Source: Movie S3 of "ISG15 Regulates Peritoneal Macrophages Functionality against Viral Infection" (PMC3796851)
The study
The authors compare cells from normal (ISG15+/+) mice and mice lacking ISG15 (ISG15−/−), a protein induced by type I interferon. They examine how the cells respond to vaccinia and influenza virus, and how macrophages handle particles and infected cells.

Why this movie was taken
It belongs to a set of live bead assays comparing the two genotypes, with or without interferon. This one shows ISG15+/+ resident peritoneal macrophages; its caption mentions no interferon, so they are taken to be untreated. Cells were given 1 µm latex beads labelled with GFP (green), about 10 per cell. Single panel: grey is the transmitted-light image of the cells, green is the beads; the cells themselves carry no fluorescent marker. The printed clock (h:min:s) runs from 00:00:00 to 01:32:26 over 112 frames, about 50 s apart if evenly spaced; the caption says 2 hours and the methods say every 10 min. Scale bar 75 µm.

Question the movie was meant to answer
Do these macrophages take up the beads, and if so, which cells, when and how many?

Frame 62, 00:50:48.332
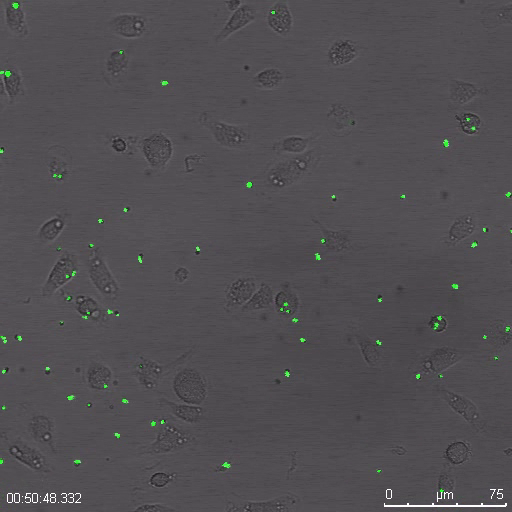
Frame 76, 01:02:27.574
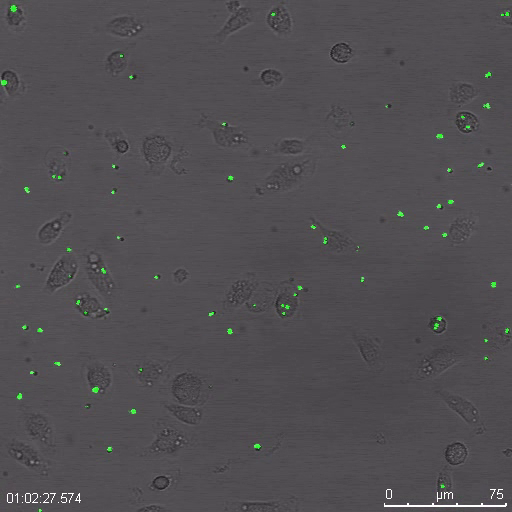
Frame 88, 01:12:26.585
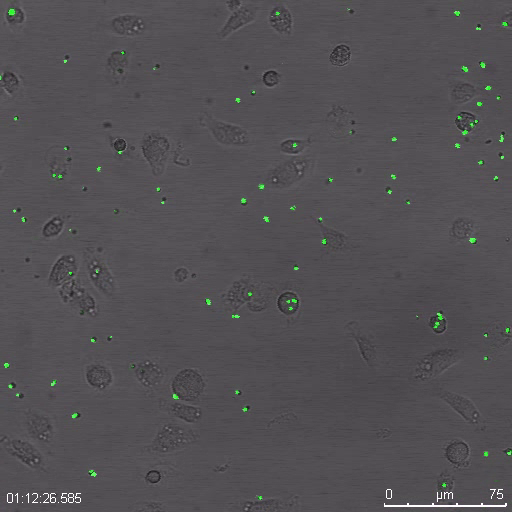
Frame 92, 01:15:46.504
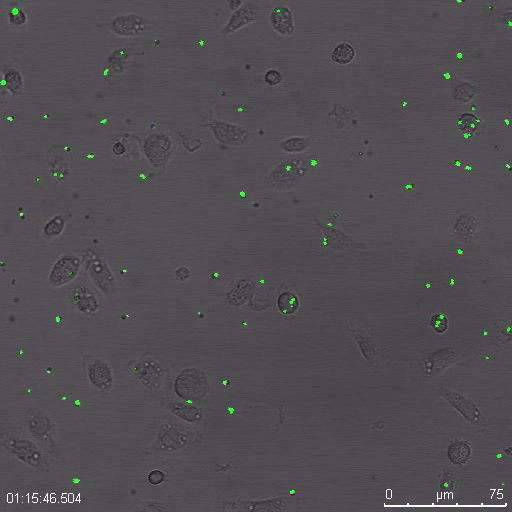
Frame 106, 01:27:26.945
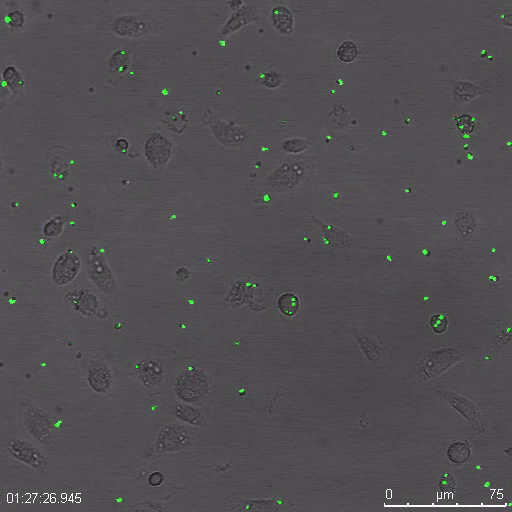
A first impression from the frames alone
Lysed remnants capture and hold beads after death. Seen: a bead sticks to the dead top cell at about 43 min and its dark body stays there. Another settles on the edge of the ghost from about 76 min and remains. Thus two of four remnants acquire a bead only after losing their outline. Inference: passive adhesion to membrane or exposed cell contents is enough for retention of many minutes, so part of the retention on live cells may also be passive. The remnants act as an in-field negative control for active engulfment.

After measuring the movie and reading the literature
Some burst macrophages still hold latex beads
At least 4 of 15 macrophages that burst during filming (1 of 4 in this movie, at least 3 of 11 in a second) later gained a bead that stayed, in one case for about 50 minutes, so a bead that stays on a cell is not by itself proof that the cell ate it.

Several macrophages in this field burst while they are filmed: they lose contrast abruptly, swell into a pale balloon and keep a clump of granules. The first reader reported that two of four such remnants gain a bead only after bursting. I find one clean case of four here, and at least three of eleven in Movie S4.

No viability dye, outside-bead stain or actin inhibitor was used in this movie, so death is judged by shape and the cause of retention is untested.

The clean case is the top cell. It is intact at frame 48 and collapsed at 49; a bead touches its rim at 52 and is still there at 112, about 50 min later. Its dark body was found in all 60 frames from 53 and moves by about a third of a pixel, although its green fades. At the central ghost a bead stays by the rim in 24 of 24 frames, but roams along 20 px beside a living neighbour, and beads had touched the intact cell. The right cell also had a bead beside it before it opened, and the left remnant's third bead is within the glass null.

Glass catches beads too: two clear cases over a far larger area here, and many static particles in S4. Random glass discs were occupied for at most 9 frames at 5 px, but my remnant discs were centred on beads, so that contrast is flattering. In S4, one remnant already burst by frame 50 receives its bead at 64 and keeps it to the end, and another collects several; the rest show no clear gain.

I infer passive sticking or trapping for these few beads, because the bodies show no motility or recovery. A rough unblinded tally gives remnants no fewer captures per hour than live cells, but most of those events are not clean. Remnants are therefore not a negative control for engulfment, and they do not measure how much retention on living cells is passive.

The parts of the paper I read do not report this. Figure 6 shows the experiment and quantifies uptake in fixed samples, so its conclusion is not directly threatened; surface-bound beads are mentioned after wortmannin. The nearest paper opened, PMC2527561, already shows latex binding without engulfment when actin is blocked. What remains new is only the filmed capture of beads by a few burst macrophages: a small, useful caution for scoring bead assays.

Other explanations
1) Bead stuck to glass beside the remnant: about 0.1 for the top bead, about 0.3 for the right bead, which lies off the main body, and about 0.3 for S4 (184,314). For: two clear glass captures in S3; of 41 static objects on smooth background in S4 many are new and persist; no per-area comparison was made in S4. Against: the beads of S4 (119,437) and (390,411) move over or within the outline.
2) Different beads passing in turn: below 0.02 for the top bead; about 0.15 for the central ghost; likely for part of the left sightings.
3) Remnant still alive and engulfing: about 0.03-0.05; judged by shape only.
4) Attachment before or during lysis (receptor binding on an intact membrane): about 0.3 for the central and right cells; possible for the top cell given 3 frames; excluded for S4 (119,437).
5) Central bead held by the granular neighbour: about 0.25.

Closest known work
Nearest opened: PMC2527561 (keyword passages). Macrophages with unopsonised latex beads; cytochalasin D leaves total binding unchanged but cuts internalisation by 90%; poly(I) cuts binding by 96%. Same: latex stays on macrophages without engulfment, which is the main lesson. Differs: living, receptor-dependent binding at a fixed endpoint. Left as new: only the time-lapse sight of beads first gained by already burst macrophages.
PMC10611922 (keyword passages): pyroptotic corpses retain organelles; no capture of outside particles in the passages read.
PMC5158079 (not opened, abstract opening only): Pseudomonas aeruginosa binds apoptotic and necrotic cells; the same principle with bacteria.
PMC13295431 (not opened, abstract opening only): adherent and internalised beads are hard to tell apart.
That dead cells bind reagents non-specifically is established background knowledge. My searches match titles and abstracts only, so absence of a closer paper is weak evidence.

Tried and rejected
Green-only tracking of the top bead fails after about f62, so the dark body was tracked. Random-disc null as decisive proof: rejected, since remnant discs were centred on beads. Left third bead as a capture: rejected, within the null. Central and right beads as clean post-lysis captures: rejected, earlier contact. Remnants as negative control for engulfment: rejected, surface not matched. S5 and S8 as controls: no remnants seen, or unsuitable. Genotype comparison: not attempted, too few events.

